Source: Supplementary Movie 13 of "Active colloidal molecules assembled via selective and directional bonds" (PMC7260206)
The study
The authors mix micrometre-sized particles with larger spheres or living cells in water, apply an alternating (AC) electric field, and study how the objects interact and move.

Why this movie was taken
It belongs to the part of the study where living yeast cells replace the large synthetic sphere. The yeast (species and strain not stated) are roughly spherical, 3–5 µm across, washed into deionised water. They are mixed with patchy particle P1, which has a polymer (dielectric) lobe 1.34 µm across and a gold-coated (metallic) lobe 1.63 µm across; the gold lobe should look darker. Objects settle on the bottom of a chamber about 50 µm high between two conductive glass plates, seen from an inverted light microscope. The field is perpendicular to the plates, so it points along the line of sight; frequency 1,500 Hz. There is no fluorescent marker. Single panel; a printed label reads "Field Off" or "Field On". Captured and played at 24 frames per second; many frames in the file are repeats. No clock or scale bar is visible in the frames seen.

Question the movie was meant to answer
How do the patchy particle and the yeast cells behave, relative to each other, without and with the field?

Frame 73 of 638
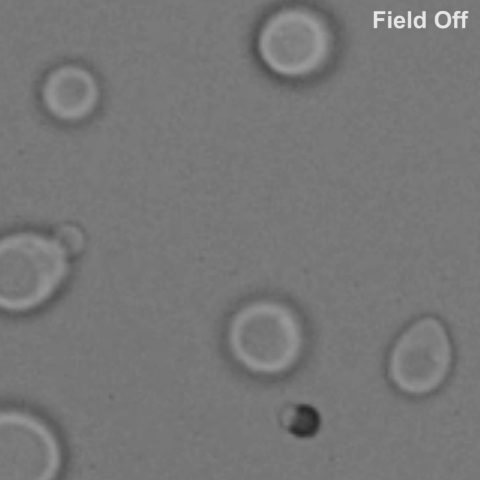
Yeast cells lie settled on the chamber floor with a single patchy particle among them, and with the field off nothing electrical is driving them together. Yeast have no swimming machinery, so in deionised water each cell should only jiggle by Brownian motion. Each is a conductive, ion-rich cytoplasm inside a thin insulating plasma membrane, wrapped in a porous, usually negatively charged wall. The cells are visible because they refract light more than water does. They are a natural mix: most are round, one is egg-shaped, and one carries a small daughter bud, so it had entered division before or during preparation.

The particle lies on its side, its dark gold lobe and paler polymer lobe both in view. It sits near a round cell, but a clear gap of water separates them, so they are not bound at this moment.

The experiment asks whether an AC field can make the two interact. At 1,500 Hz an intact membrane should largely screen the cell interior, so the cell probably responds mainly as a poorly conducting body with a mobile ion cloud. Gold and polymer polarise differently, so dipolar forces and ion-driven flows could differ between the lobes. One frame cannot show motion or whether the cells are alive.

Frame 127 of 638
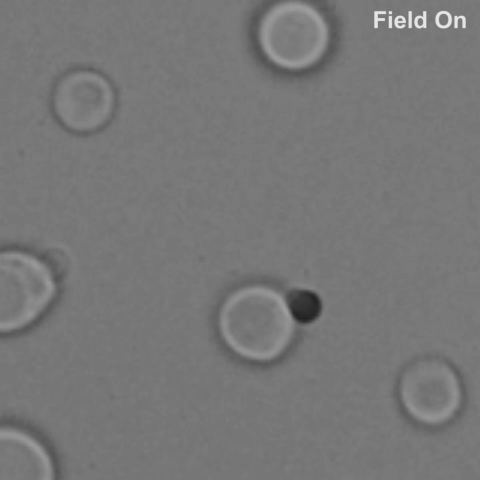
Switching on the field makes the particle and the round yeast cell a contacting pair. Field off, the particle only wandered and turned, its pale lobe swinging round, and a water gap of about 2 µm remained. Once the field is on, the particle heads almost straight at the cell and closes that gap in about 0.25 s, far too fast and direct for chance diffusion, so an attraction acts. Its polymer lobe points at the wall and arrives first; the lobe then leans forward and the particle slides about 80° around the cell without detaching. The contact is therefore mobile rather than glued, and it is made at the polymer end. Dipolar attraction and ion-driven flow around the lobes could both contribute; these frames cannot separate them.

The egg-shaped cell shortens from about 4.0 to 3.65 µm within 0.2 s of field onset while its width stays the same. It has probably tilted up, its long axis toward the field, because a polarised elongated body feels an aligning torque; a real shape change this fast is unlikely, and the study's rod-shaped bacteria visibly stand up at 1,000 Hz. The other yeast drift in different directions and form no contacts, arguing against one shared flow.

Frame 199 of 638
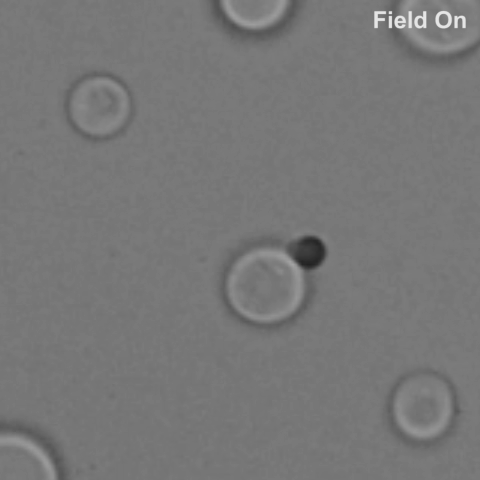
The particle has become a motor that orbits the yeast cell, completing slightly more than one turn in 3 s, always in the same sense and at a fairly steady rate. Random diffusion around the wall would pause and reverse. The pale edge of the polymer lobe stays ahead and the gold lobe trails, so the particle is held at a nearly fixed angle to the cell. This suggests that uneven ion-driven flows around the two lobes propel it polymer-first, while attraction bends its path around the wall.

The cell is not simply spinning with it: a bright internal spot, visible from mid-orbit, turns only slightly while the particle covers about half a circle. This supports a sliding contact, probably with a thin water film between. The cell also shifts away from whichever side the particle occupies, as though pushed, tracing a loop with a net displacement of about half its diameter. Nearby unpaired yeast drift without circling, so the rotation belongs to the pair.

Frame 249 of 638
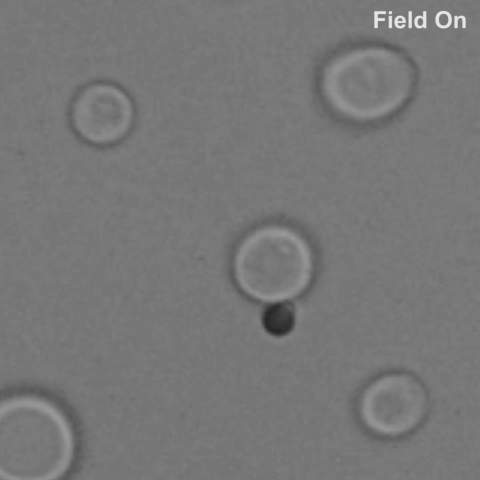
The particle keeps orbiting in the same sense and at much the same pace, covering about two-thirds of a turn in 2 s without a pause or reversal. Its paler polymer lobe still leads and sits close to the wall, consistent with steady flow-driven propulsion.

The yeast cell hardly spins: its bright internal spot turns perhaps 10° while the particle covers about 240°. The motor must therefore slip along the wall, which strengthens the case for a lubricating water film over adhesion. The cell does move, along a path that lies between straight away from the particle and opposite the particle's travel. Pushing still accounts for the first part; circling a shared centre, or a drift of the cell itself, could supply the second.

An oval yeast cell nearby drifts steadily by about its own length, probably too far for Brownian motion alone; asymmetric flows around its own body are one possible cause. It lies flat despite the field, so standing up is not universal among elongated cells.

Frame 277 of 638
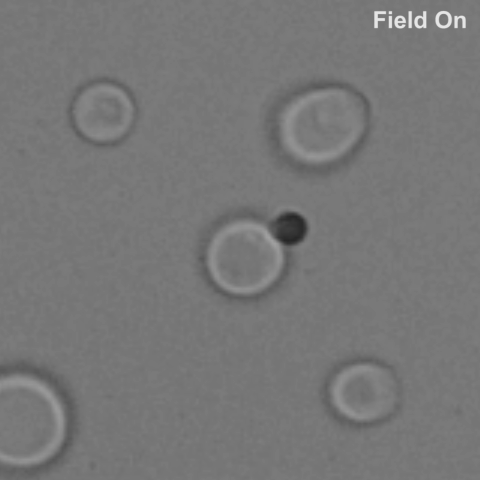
The particle motor keeps its direction but no longer its pace. It slides about a third of a turn around the yeast cell in just over 1 s, fastest through the middle, then nearly stops along the wall on the side facing the oval yeast. My earlier "fairly steady rate" needs this qualification. While it moves, the pale polymer lobe leads at a slant; at the slowdown that lobe points more into the wall. Flow-driven thrust would then press the particle against the cell rather than along it, a plausible cause of the stall. Flow from the approaching oval cell could also oppose it. Contact persists throughout, so attraction does not depend on orbiting.

The partner cell shifts by about a third of its diameter, away from the particle's side, with little spin.

The oval yeast travels about 3 µm toward the pair (scaled from the gold lobe) and turns slightly. That is well beyond Brownian jiggling, supporting field-driven motion, perhaps from its asymmetric shape. Another yeast barely moves, arguing against bulk flow.

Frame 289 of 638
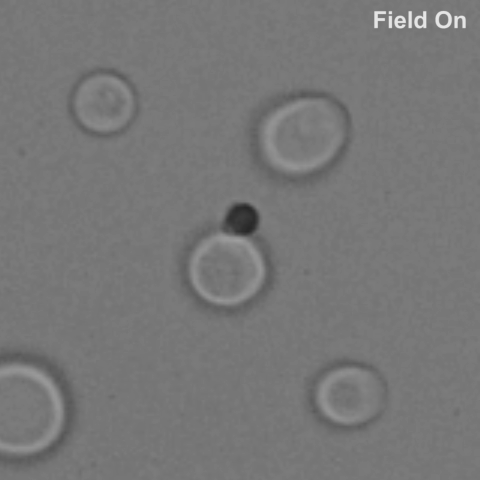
The stalled motor restarts, sliding about 40° further around the yeast wall in 0.5 s, slowly at first and then faster, in the same sense as before. Its pale polymer lobe lies against the wall, angled ahead of the gold, so thrust should have two parts: one along the wall, driving the orbit, and one into it.

The inward part fits the partner cell's motion. The yeast is displaced by about 1 µm, almost straight away from the particle, and the particle follows while sliding sideways. Circling a shared centre would move the cell across that line, so over this interval my original "pushed" fits better.

The oval yeast moves about 1 µm in nearly the same direction, keeping its distance from the pair rather than closing in. A local flow could therefore carry both, though two yeast on the other side of the pair drift differently. Because the orbit resumes with the oval still nearby, obstruction by that cell is a weaker explanation for the stall.

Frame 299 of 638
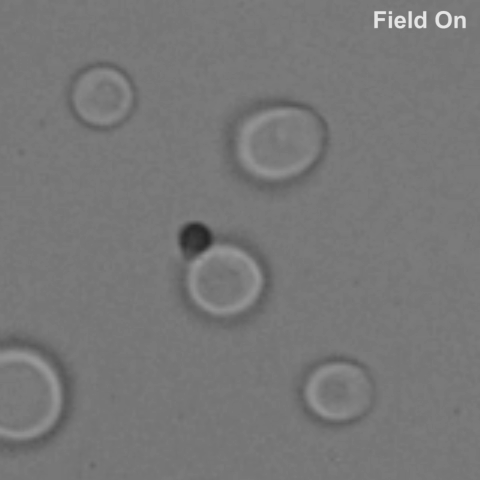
The particle motor is running smoothly again, sliding about 50° further around the yeast wall in 0.4 s. That is close to the average pace of its first full orbit, so the stall was temporary and left the motor and the contact intact. Its pale polymer lobe still leads, angled partly forward and partly into the wall, as expected if ion-driven flow supplies both orbiting and inward thrust.

The partner yeast shifts about 0.5 µm, again mainly away from the particle rather than opposite its sliding motion, which further supports pushing.

The oval yeast travels about 1.2 µm, while its long axis turns by perhaps 15–20°. It moves roughly along that axis, now in a clearly different direction from the partner cell. This weakens my earlier suggestion that one local flow carries both. Its own asymmetric shape is probably steering field-driven flow around it, since yeast cannot swim. The other yeast move less, along differing paths, and none circles.

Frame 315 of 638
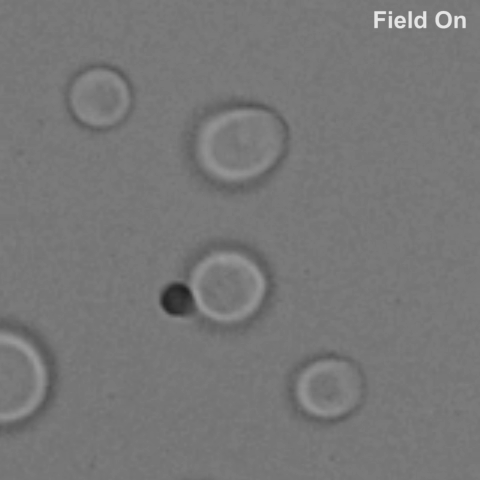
The particle motor keeps the same orbital sense, sliding another 70° or so around the yeast wall in about 0.7 s, a little below its first-orbit average. Its polymer lobe turns by roughly the same angle, still ahead of the gold and tilted into the wall, so thrust probably keeps its direction relative to the cell.

The partner yeast moves only about 0.35 µm with little spin. It first shifts away from the particle, then nearly stops and edges back slightly as the particle descends its flank. Pushing fits the early part; the late part is too small to separate a counter-motion from thermal jostling, which moves such cells by roughly 0.2 µm over times like this.

The oval yeast travels about 1.8 µm along a nearly straight path at almost its earlier pace, passing the pair without being captured, so no strong yeast–yeast attraction is evident. The large, round-looking yeast at the edge also moves about 1.1 µm, in a different direction, so an obviously oval outline is not required for such drift. Subtler asymmetry or local flow could explain it.

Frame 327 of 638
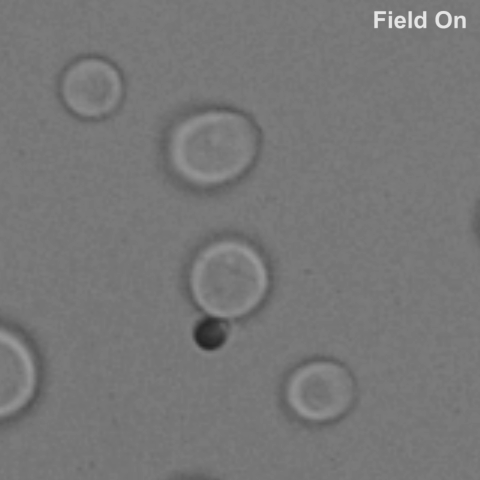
The particle motor keeps its orbital sense, sliding another 55–60° around the yeast wall in 0.5 s, near its first-orbit average but easing off toward the end. Its polymer lobe turns with it, still ahead of the gold and tilted into the wall, so the same two-part thrust probably persists. The slight slowdown is no stall, and contact is never lost.

The partner yeast moves about 0.4 µm with no clear spin. Its path lies between straight away from the particle and opposite the particle's travel, so pushing and counter-motion could both contribute.

The oval yeast covers about 1.4 µm at nearly its earlier speed. The three smaller-moving unpaired yeast travel roughly 0.5 µm, all sharing a component in the oval's direction. My earlier dismissal of bulk flow was therefore too strong: a weak common drift, or slight stage drift, may be superimposed, although it cannot explain the oval's faster travel. Allowing for it would make the partner's displacement point more directly away from the particle, favouring pushing.

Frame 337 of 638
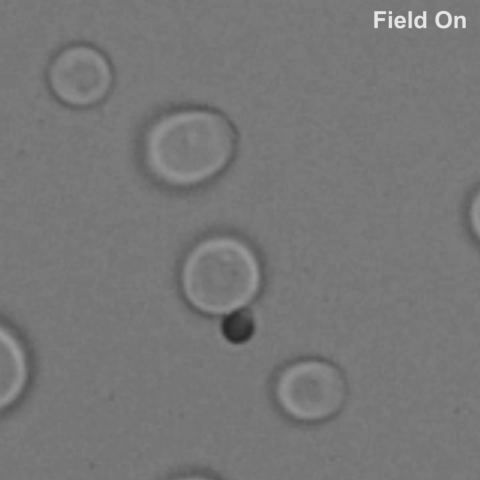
The particle motor keeps its orbital sense, sliding about 38° further around the yeast wall in 0.4 s, roughly three-quarters of its first-orbit pace, without losing contact. Its pale polymer lobe turns by a similar angle but shows less, so it is probably tucked further against the wall. That could put more of the thrust into the cell and less along it. The yeast's internal spot does not follow the particle; if anything it turns a few degrees the other way, again supporting slip over adhesion.

The unpaired yeast now share a clear drift component, most by about 0.5–0.8 µm, including cells at opposite edges, so bulk flow or stage drift is likelier than I first allowed. The partner yeast's own shift, about 0.4 µm, lies close to that drift, so this interval gives little support for the pushing I favoured last time. The oval still outpaces the others, at about 1.1 µm, so it probably retains some propulsion of its own from field-driven flow.

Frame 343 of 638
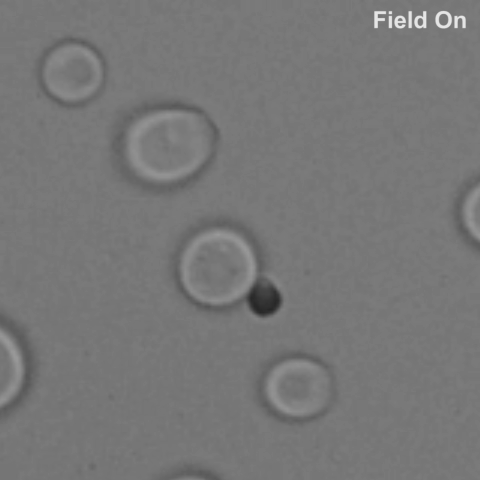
The particle motor speeds up, sliding another 38° or so around the yeast wall in the same sense in only 0.25 s, without losing contact. Its polymer lobe now leans further forward than in the slower stretch before, so more of the ion-driven thrust probably points along the wall; this supports the link I drew between a tucked-in lobe and a slower orbit. The oval yeast is also faster, covering some 1 µm, but the small round yeast beyond it is not, so no common flow explains the change.

The partner yeast shifts about 0.5 µm with almost no spin of its internal spot, so the particle still slips along the wall. Most unpaired yeast drift sideways by roughly 0.4–0.6 µm, but the partner moves almost straight away from the particle, roughly where the polymer lobe points. That is what pushing predicts, with no sign of counter-motion, although a shift this small is only a few times thermal jostling.

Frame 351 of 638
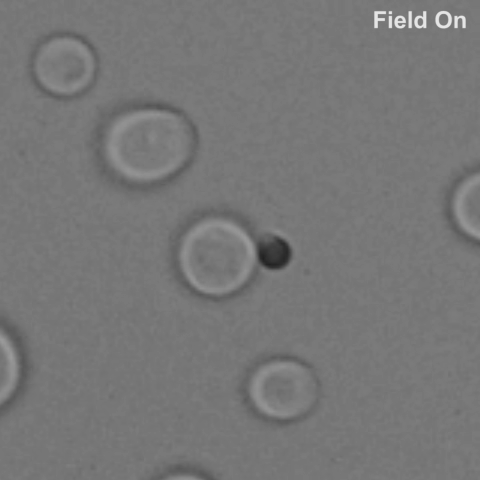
The particle motor sustains its orbit, sliding roughly another 38° around the yeast wall in 0.33 s, close to its first-orbit pace and still in contact. Its advance is nearly equal from image to image, so I see no real pauses. The polymer lobe still leads, tilted partly into the wall, which fits steady thrust from uneven ion-driven flow.

The partner yeast moves about 0.5 µm in nearly the direction the particle travels, while most unpaired yeast drift sideways. Circling a shared centre would send it the opposite way, and inward pushing alone would move it away from the particle. Wall friction or viscous drag may instead be carrying the cell along as cargo, but one shift this small is weak evidence.

The cell's faint internal spot also seems to turn perhaps 15–20° with the orbit, unless the spot itself moved within the cytoplasm or the cell turned by thermal motion. The particle still outpaces it, so slip persists. The oval yeast, at about 1 µm, still moves farther than its neighbours.

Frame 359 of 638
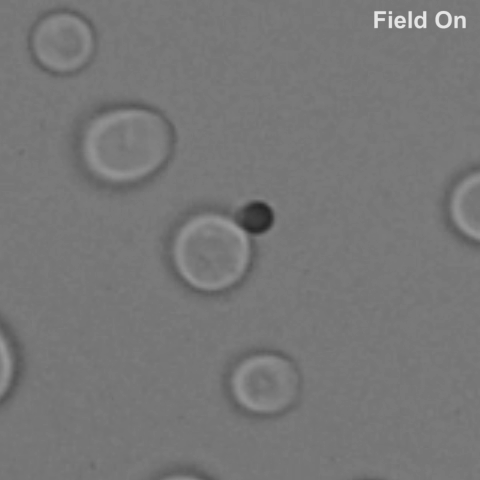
The particle motor slides about 33° further around the yeast wall in 0.33 s, slightly below its first-orbit average, keeping contact. Its polymer lobe turns by a similar angle and still leads, angled partly into the wall, so the source of thrust probably turns with the orbit.

The partner yeast moves only about 0.35 µm, mostly at the start, then nearly stands still while the particle covers most of its arc. A faint bright internal spot also keeps its orientation through that arc. Slip therefore dominates again, and my cargo picture and the slight spin I suggested last time are both less secure.

The oval yeast covers about 1 µm, but a round yeast ahead of it now moves about 1.1 µm nearly at right angles to the oval's path, keeping their separation about the same. Cells polarised side by side by this field should repel, so the approaching oval may be deflecting it, though self-driven motion is possible. Three cells at the edges of the view shift 0.3 µm or less, so a shared drift cannot explain these faster movements.

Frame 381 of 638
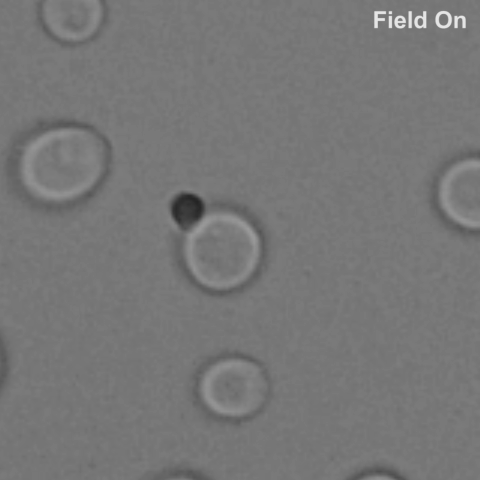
The particle motor swings about 90° further around the yeast wall in 0.9 s, in the same sense and in contact, at about four-fifths of its first-orbit pace. It advances briskly, eases off through the early middle, then recovers while the oval yeast moves more evenly, so a brief slowdown is likely despite frame repeats. The polymer lobe turns through nearly the same angle and still leads, partly facing the wall, so the lobe arrangement that probably sets the thrust direction is preserved.

The partner yeast barely moves through the middle, then shifts sideways, for about 0.5 µm overall. This late shift opposes the particle's travel and the drift of several neighbours, favouring counter-motion and weakening my cargo interpretation. Its interior shows no rotation approaching 90°, so slip continues.

The oval yeast travels about 3.3 µm away, pointing much as before. The round yeast it approached keeps moving but at roughly half its previous speed as their gap widens, consistent with fading dipolar repulsion, though not proof.

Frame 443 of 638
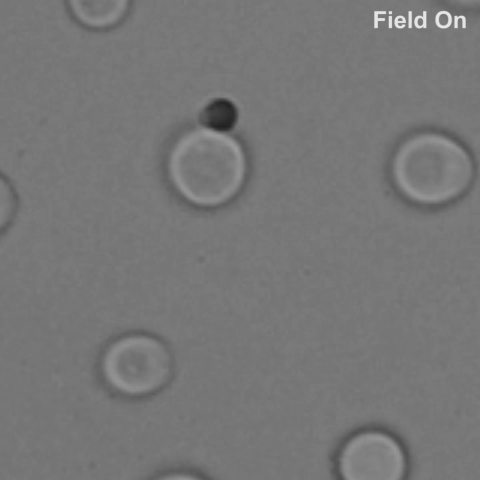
The particle motor covers about 305° around the yeast wall in 2.6 s, keeping its sense, its contact and nearly its first-orbit pace. The polymer lobe turns with it, leading and tilted into the wall, so thrust probably stays fixed relative to the cell. A bright spot inside the yeast keeps its orientation through at least the first half-turn, confirming slip.

The partner cell travels about 4 µm, roughly its own diameter, although orbit-related shifts should largely cancel over almost a full turn. A steadier drift must therefore be added, perhaps partly shared, since several neighbours move weakly the same way. On top of it, the cell veers away from whichever flank the particle occupies, and nearly stops once the particle sits ahead of its drift. That timing favours pushing over the counter-motion I preferred last time.

The oval yeast moves about 5 µm, largely out of view. The once egg-shaped yeast that seemed to tilt up at field onset, now only slightly oval, covers nearly 5 µm roughly along its own long axis. Fast travel is therefore not unique to the large oval cell, and a partly tilted, egg-shaped body would give the asymmetry needed for field-driven propulsion.

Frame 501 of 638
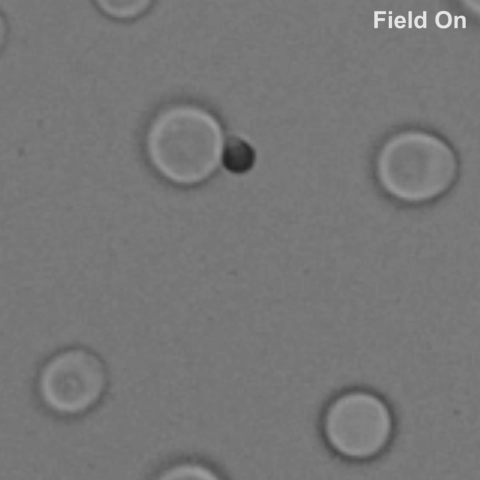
The particle motor covers about 270° around the yeast wall in 2.4 s, in the same sense, in contact and at roughly nine-tenths of its first-orbit pace. Its advance is uneven, slowing when the polymer lobe leans more into the wall, though thermal jostling must add to this. The lobe turns with the particle and still leads, as steady ion-driven thrust would require. A bright spot stays on the same side of the yeast interior, turning perhaps 15° while the particle passes around most of the wall: the clearest evidence yet for slip over adhesion, with at most a weak drag on the cell.

The partner cell hardly moves while the particle lies ahead of its recent drift, then travels about 1.5 µm once the particle passes round to the opposite side. That timing again favours pushing, although its initial sideways path requires some added drift.

The neighbours move in different directions, so the shared drift I proposed earlier cannot explain this interval. The smaller, slightly oval yeast travels about 3 µm, its long axis tilting as its path bends and slows, consistent with shape-steered propulsion.

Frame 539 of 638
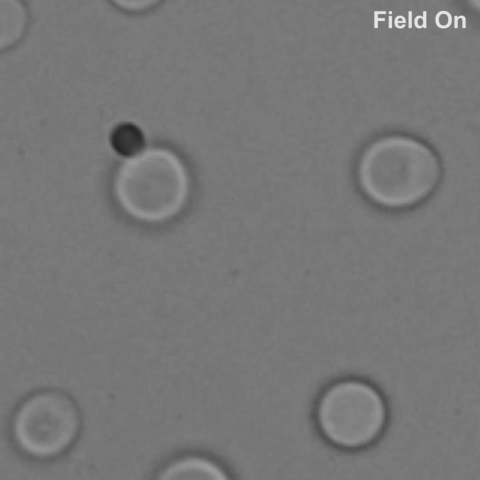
The particle motor keeps its contact but runs down, covering about 135° around the yeast wall in 1.6 s and then coming to a halt. It holds a normal pace for the first half, then slows steadily over the last half second. As it slows, its pale polymer lobe, which had leaned ahead of the gold through every orbit so far, swings back until it points straight into the wall and, in the last image, slightly past that line to the other side. Ion-driven thrust would then press on the cell with little or nothing left to drive the orbit, the strongest support yet for that explanation of the earlier stall.

The partner yeast travels about 2.5 µm and keeps moving as the orbit slows. It first heads away from the particle on its flank, then its path bends as the particle swings round, staying mostly opposite it. This is strong evidence for pushing over counter-motion.

Neighbours move in different directions, so shared drift cannot explain that curved path. The smaller, slightly oval yeast starts slowly, then travels about 2.4 µm without a particle, so field-driven motion of a cell alone can be just as fast.

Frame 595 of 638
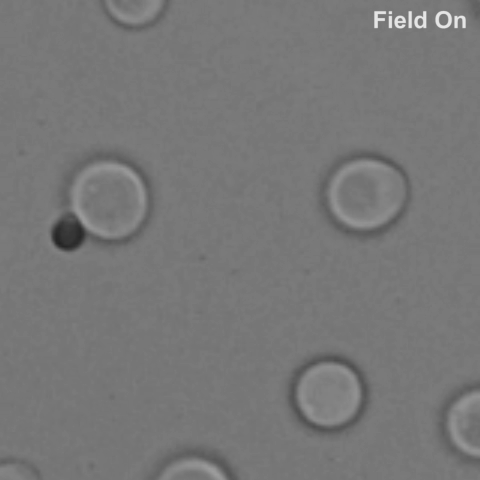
The particle motor reverses. From its halt it sets off back the way it came and slides about 260° around the yeast wall in 2.3 s in the opposite sense, still in contact and at roughly nine-tenths of its first-orbit pace. The polymer lobe has flipped across: within about 0.1 s it leans as far to the new leading side as it did to the old one, and it leads again for the rest of the interval. The sense of the orbit is therefore not fixed by the cell or the field; it follows the side to which the lobe leans, as expected if ion-driven thrust pushes the particle lobe-first. What tipped the lobe over is not visible; thermal rotation of so small a particle is a likely trigger.

The bright spot inside the yeast does not turn back with the reversed orbit, so the contact continues to slip.

The partner cell travels about 2.3 µm. It is first driven away from the particle as the particle passes back over it and down the other flank, which fits pushing whichever way the motor runs. Its last shifts do not run straight away from the particle, so another motion contributes. Two neighbours share its sideways component, but along differing paths, so uniform drift is unlikely.

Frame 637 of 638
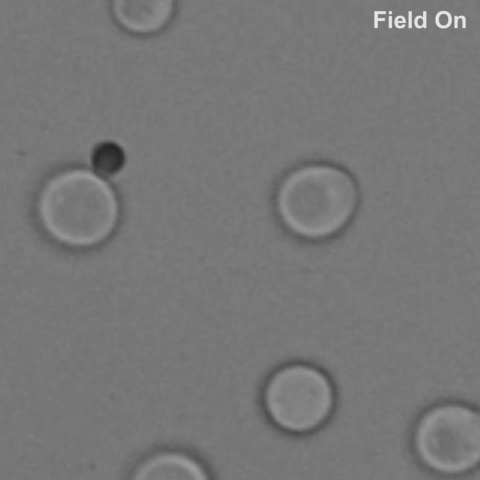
The particle motor ends the movie in contact and in its new, reversed sense, covering about 160° in 1.75 s, roughly three-quarters of its first-orbit pace. It runs at full speed while the polymer lobe leans clearly ahead of the gold, then slows over the last 0.7 s to a crawl as that lobe swings in to point straight at the wall. This is the same posture that preceded the reversal, so lobe tilt very probably sets both the speed and the direction, dividing ion-driven thrust between orbiting and pressing on the cell. Which way the motor would go next cannot be told.

The bright spot inside the partner yeast ends in almost its original orientation for this interval, so the contact slips.

The partner cell barely moves while the particle is on one flank, although most neighbours are already drifting that way, then travels about 1.5 µm once the particle has passed over to its other side. Pushing against, then with, a shared drift fits this. A lopsided, unpaired yeast travels farther, about 2.5 µm. Since the field stays on, whether the pair separates without it remains untested here.

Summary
An AC field pairs a patchy particle with a yeast cell and turns the particle into a motor that slides around the cell wall. With the field off (from 3.0 s), a water gap of about 2 µm separates them and the particle only wanders and turns. At field onset (4.3 s) the particle closes that gap in about 0.25 s, polymer lobe first. It then orbits about five and a half turns in one sense until about 22.4 s, halts, and reverses, covering a little over one more turn in the opposite sense before slowing to a crawl at the end (26.5 s). Contact is never lost.

The polymer lobe sets the course. It leans ahead of the gold while the particle orbits, swings to point straight into the wall as the particle halts, and flips to the other side as the orbit reverses. This fits uneven ion-driven flows pushing the particle lobe-first while attraction, probably dipolar or flow-mediated, holds it. Smaller speed changes follow the lean only loosely.

The yeast turns far less than the particle, so the contact slips. The pair ends about 11 µm from the cell's starting place. Once drift is averaged out over each orbit, the cell moves away from the particle at roughly 0.9 µm/s, so pushing is the main effect of the motor on the cell. Single shifts of a few tenths of a micrometre also contain thermal jostling. Unpaired yeast also travel, without circling.

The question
Without the field, the particle and yeast stay separate. With it, the particle attaches to one yeast cell by its polymer lobe and orbits persistently, in either sense, while that cell is pushed about. The movie answers the descriptive question clearly for this pair: frame 73 shows the gap, frame 127 the contact, frames 289, 337 and 443 the orbit in the first sense, frame 539 the halt, and frames 595 and 637 the reversed orbit. It answers only partly in general. There is one particle, one reversal, and the field is never switched off again, so detachment is untested. Flow and polarisation are not visible, so the mechanism is inferred. Other work shows that asymmetric particle dimers and metal-dielectric particles propel sideways under a vertical AC field (PMC10558450).

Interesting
First, the motor reverses when its lobe tips across to the other side. I am confident of the link between lean and direction, less of its trigger: thermal rotation, the cell surface or a neighbour's flow could tip the lobe. Counting reversals over many pairs, at several particle sizes, temperatures and frequencies, would separate these.

Second, a bright internal spot turns by only about 95° while the particle makes some four and a half turns, in the same sense, and does not turn back after the reversal. I am fairly confident of slip; the slow turn could be weak drag, thermal rotation or movement of the spot in the cytoplasm. Wall-fixed labels such as stained bud scars would test this; altered wall mannoproteins or salt would probe the film.

Third, the egg-shaped cell shortened in outline within 0.2 s of field onset, probably tilting toward the field, and later travelled several micrometres unaided, yet a larger oval cell lay flat and travelled too. Shape asymmetry could drive flow around a cell without a particle. I am moderately confident in the tilting and the extra motion, less in their causes. Three-dimensional imaging of sorted round, oval and budded cells, with tracer beads, a viability dye and field-off controls, would test them.

